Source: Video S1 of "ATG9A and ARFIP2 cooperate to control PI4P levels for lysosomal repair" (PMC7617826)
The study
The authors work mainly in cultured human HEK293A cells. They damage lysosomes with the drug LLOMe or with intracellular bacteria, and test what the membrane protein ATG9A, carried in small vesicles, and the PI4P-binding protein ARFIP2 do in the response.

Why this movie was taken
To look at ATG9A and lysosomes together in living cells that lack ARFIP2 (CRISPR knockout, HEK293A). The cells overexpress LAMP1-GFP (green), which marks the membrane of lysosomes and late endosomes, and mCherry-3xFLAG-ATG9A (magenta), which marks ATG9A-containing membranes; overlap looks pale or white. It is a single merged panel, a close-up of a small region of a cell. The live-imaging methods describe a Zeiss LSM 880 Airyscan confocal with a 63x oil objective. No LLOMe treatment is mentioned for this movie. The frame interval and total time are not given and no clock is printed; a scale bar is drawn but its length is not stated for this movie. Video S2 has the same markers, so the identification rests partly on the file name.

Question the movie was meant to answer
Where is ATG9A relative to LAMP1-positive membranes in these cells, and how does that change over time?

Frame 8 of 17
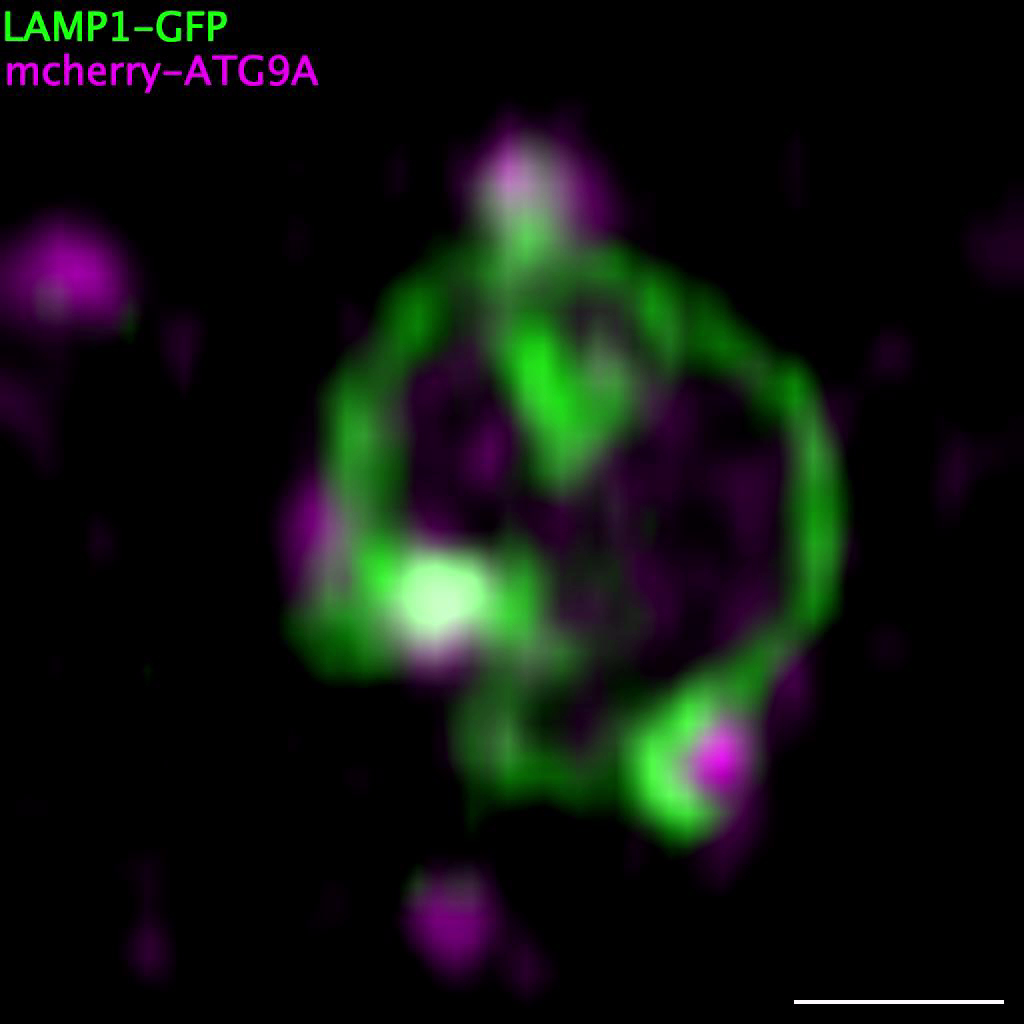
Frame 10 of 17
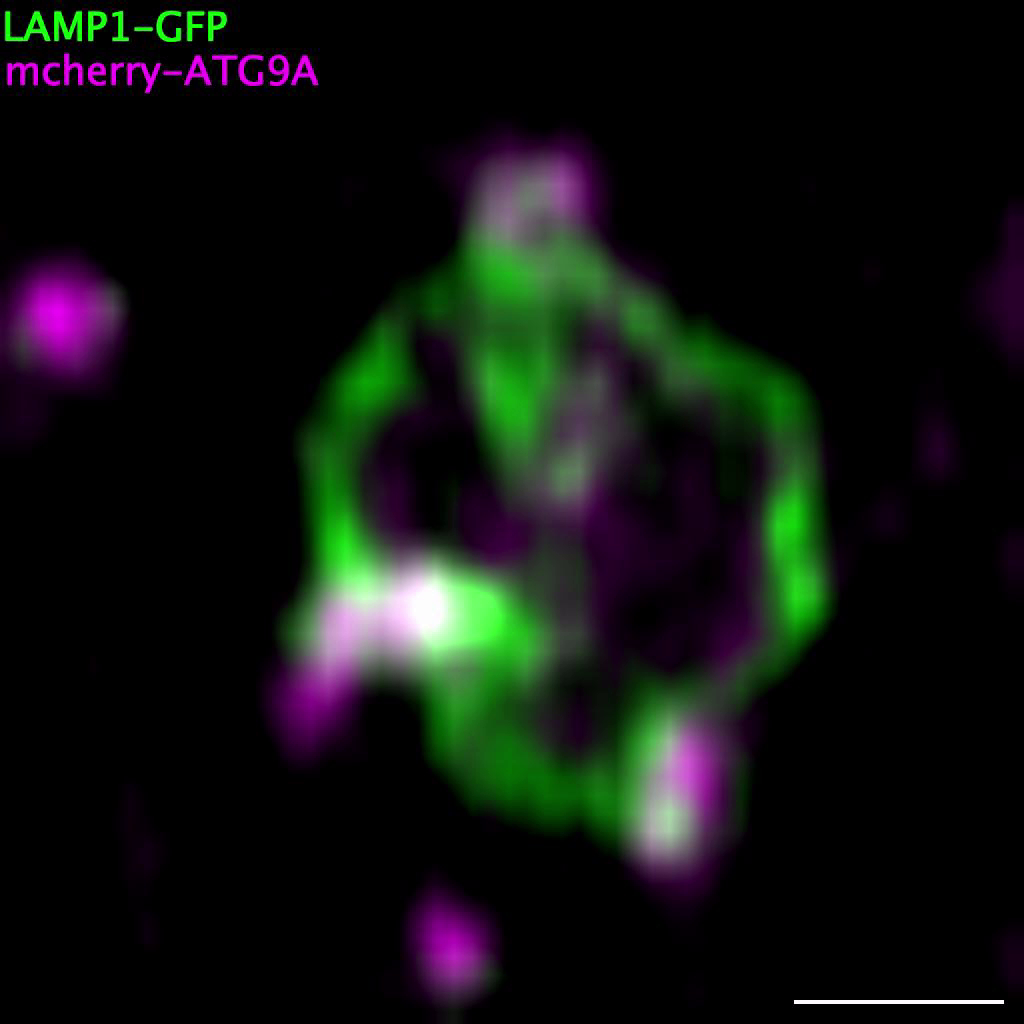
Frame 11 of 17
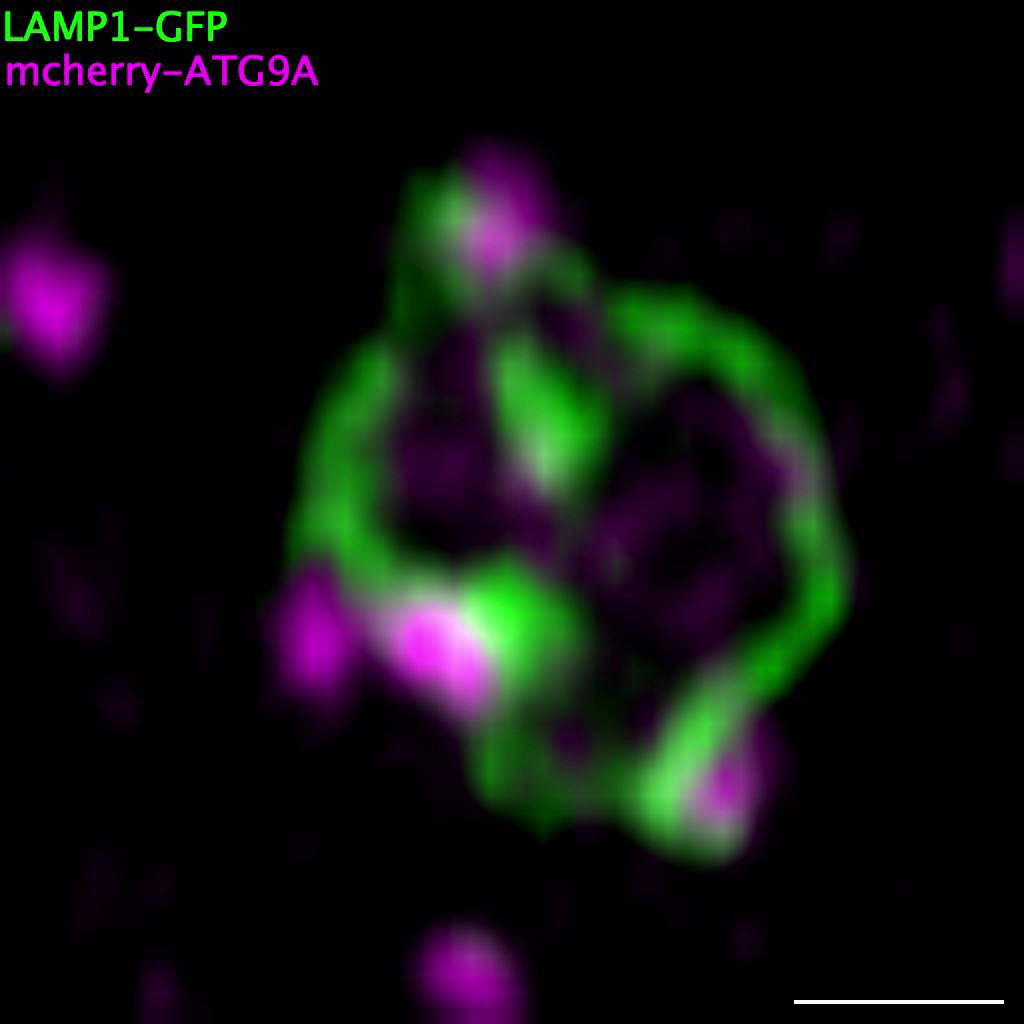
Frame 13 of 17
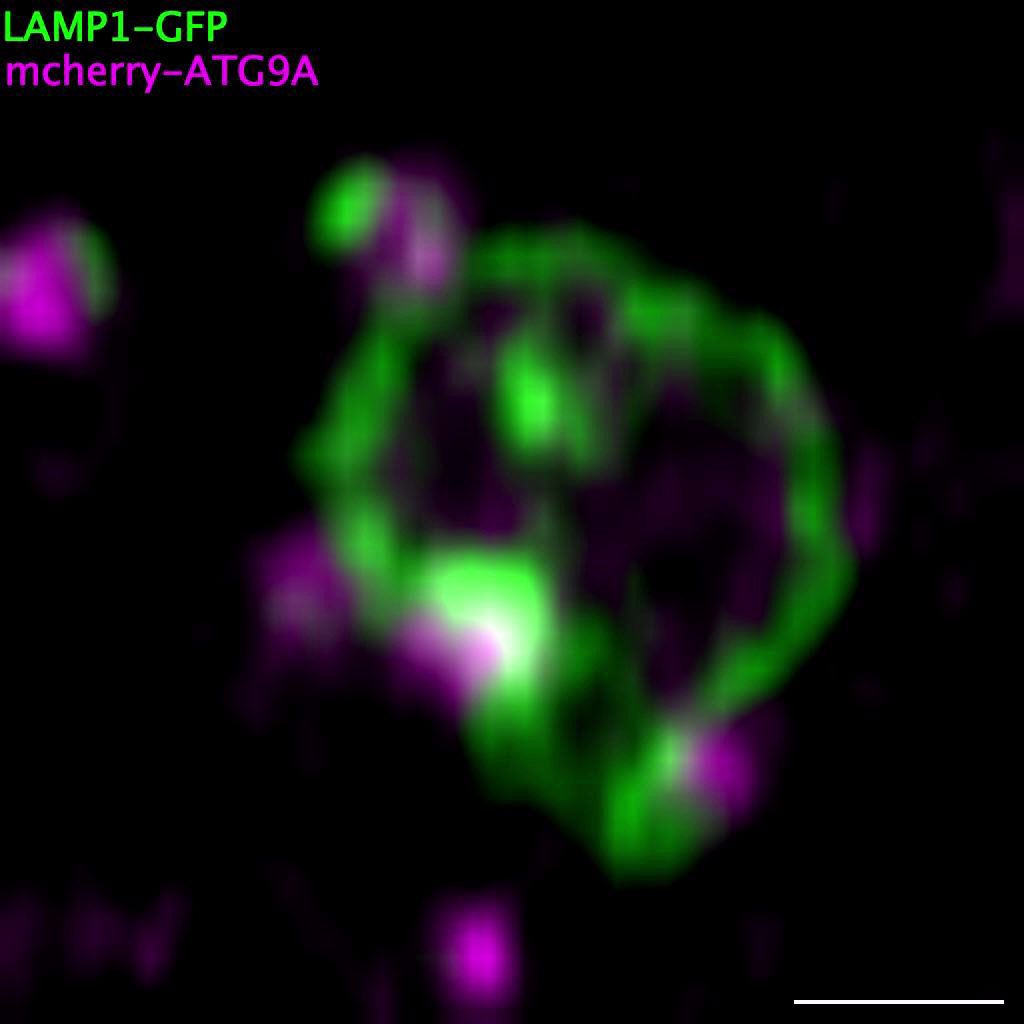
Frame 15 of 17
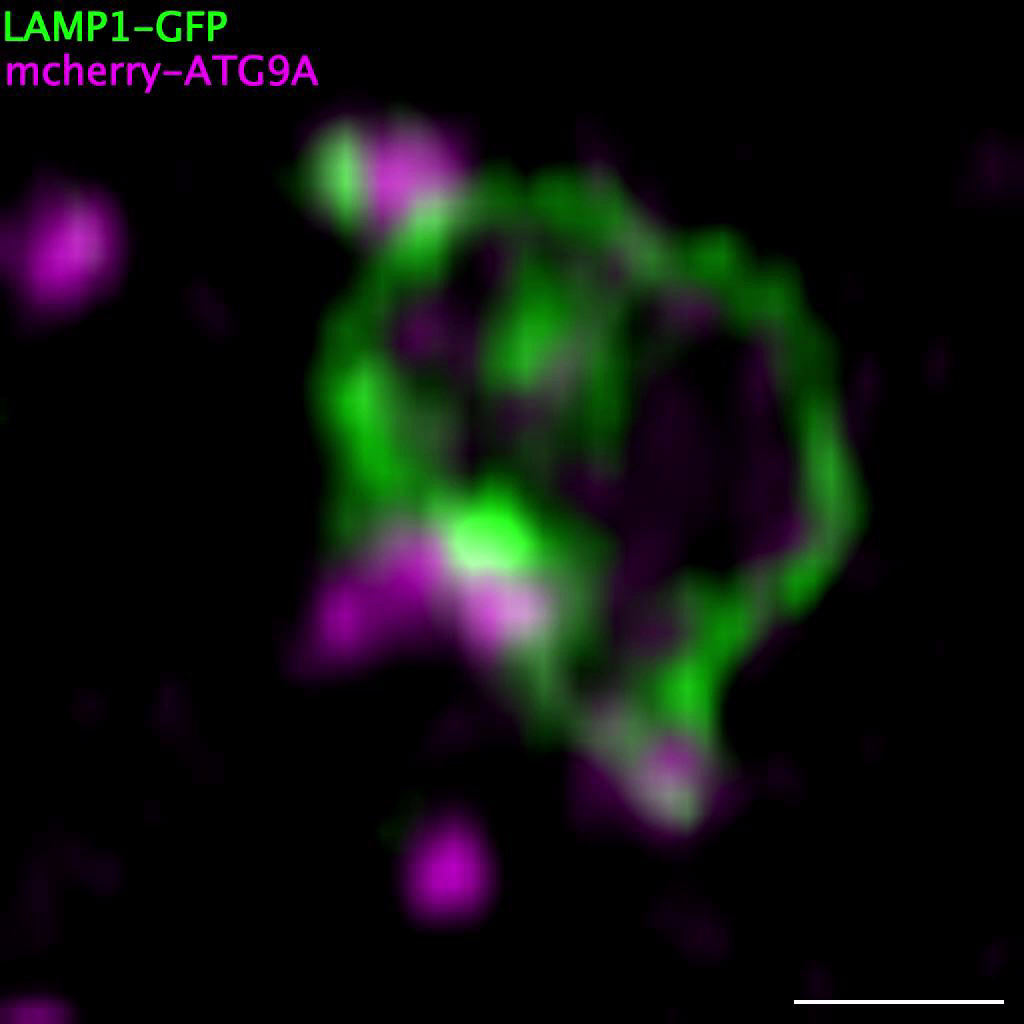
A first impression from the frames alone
ATG9A marks a LAMP1 protrusion that becomes a small LAMP1 body still joined through ATG9A. Seen: LAMP1 reaches into the ATG9A patch (frames 8 and 10), flanks it (11), and is then a rounded body on its far side (13-16), with ATG9A between it and the large compartment. The rim beneath closes into a smooth arc, and by 16 only a dim bridge remains. Inference: ATG9A may mark the neck of a budding or reforming lysosome, or tether a small lysosome that swings out. ATG9A curves around the small body in 16, so it may belong more to the daughter or partner than to the parent. The background does not describe ATG9A at a lysosomal budding neck. Alternatives are a pre-existing small lysosome rotating into the plane, or a connection lying out of focus.

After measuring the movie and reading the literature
Lysosome bulge becomes a knob beside ATG9A patch
At one contact on one large lysosome-like compartment, a bulge comes to look within about three seconds like a 0.3-micrometre knob on the far side of an ATG9A patch, but a single optical slice cannot tell whether the knob is budding, docking or just turning into view.

What decides the interpretation cannot be tested here: the movie is one optical slice, with no photobleaching, volume or wild-type counterpart. The observation rests on one contact on one compartment, in one of two movies with these markers.

What is seen is real. The large LAMP1 compartment keeps an ATG9A patch at its top in all ten distinct images, which Fig. S2J times at 0.6 s apart. In frames 8 and 10 LAMP1 forms a broad protrusion within the patch. A distinct tip appears at frame 11, and in frames 13-16 a bright knob of about 0.30 µm lies on the far side of ATG9A. In two of those three images ATG9A fills the LAMP1 gap; in frame 16 its peak has shifted to the knob side. The offset does not follow motion, so channel delay is unlikely.

Several measurements speak against budding. The bridge does not fade: 40, 58, then 46, slightly below weak rim at 52-76. The knob never leaves. LAMP1 already projects here at frames 3 and 5, and at frame 3 it is already a separable peak, ratio 0.25. The separation measure also flags interior and other rim spots, so it is not specific to buds. Small unattached LAMP1 bodies with ATG9A nearby occur in both movies, which supports a docked neighbour. A short tubule on a lasting ATG9A domain, swinging through the slice, is only slightly favoured over that neighbour.

Video S2 does not strictly repeat it: a protrusion with ATG9A and small bodies beyond are visible, but those bodies are separate.

The authors printed every image of this event in Fig. S2J, with arrowheads on this contact from 1.2 s, calling it overlap. Their text names ATG9A micro-domains for this movie and tubulation for Video S2. Their EM, Figs 1C and S1C, prompts them to suggest tethering, fusion or budding. The knob is not discussed. Other opened papers cover ATG9A recycling from endolysosomes, PI4P-linked lysosome tubules and tethered or hourglass organelles. My searches, limited to open titles and abstracts, found no paper with ATG9A at the neck of a LAMP1 bud. What is left as new is a detail of one contact; cause, continuity and any role of ATG9A are untested.

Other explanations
1. Separate small LAMP1 vesicle, docked with or carrying the ATG9A compartment, turning into the plane (about 37%). For: stable 0.30 µm size, high brightness; free ATG9A puncta have small LAMP1 flanks that change side; unattached small bodies in both movies; near-separation at f13. Against: LAMP1 projects at this site in f3-f11.
2. True budding with ATG9A at the neck (about 10%). For: protrusion, then knob, with ATG9A in the gap in 2 of 3 images. Against: no detachment; bridge 40 -> 58 -> 46; f3 already separable; f16 ATG9A is on the knob side; one contact.
3. Arrival, fusion or kiss-and-run of a small lysosome (about 5%). Order of images does not favour it.
4. Channel lag, focus or processing (about 3%). Offset does not follow motion; axial overlap cannot be excluded.

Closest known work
Nearest: PMC7617826 (source; passages and figures opened): same movie and contact, ATG9A micro-domains, tubulation, EM suggestion of budding or tethering. Left as new: only the knob beyond ATG9A at one contact.
PMC7888711 (passages opened): SNX4 recycles ATG9A from LAMP1 endolysosomes; same idea of ATG9A leaving lysosomes; no LAMP1 bud with ATG9A at its neck in the passages read.
PMC8632344 (passages opened): PI4K2A/PI4P, LAMP1 tubules and dynamin-2 scission in lysosome reformation; no ATG9A in the passages read.
PMC8186482 (passages opened): tethered LAMP carriers and hourglass late endocytic profiles by EM, fusion favoured, fission not excluded; no ATG9A in the passages read.
PMC12663346 (passages opened): ATG9A and PI4KIIα go to lysosomes on PIKfyve loss; no such event in the passages read.
PMC5891424 and PMC11188082 (abstract openings only): ATG9A on SNX18 tubules; LRRK2-driven lysosomal tubules sorted into vesicles.

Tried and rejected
Channel lag: offset directions do not track motion. Steady thinning of the bridge: rejected (40, 58, 46). A structure new at f8: rejected (f3 and f5). Low bottleneck ratio as a bud detector: not specific, it flags interior and rim spots too; a first run of it returned nothing and was repeated on a 4-fold smaller image. Strict repeat in Video S2: not found. Centroid offset at the top contact: uninformative, its window includes rim. Half-maximum area is meaningless at f5-f10. Flanks of free puncta are weak signal, used only qualitatively.

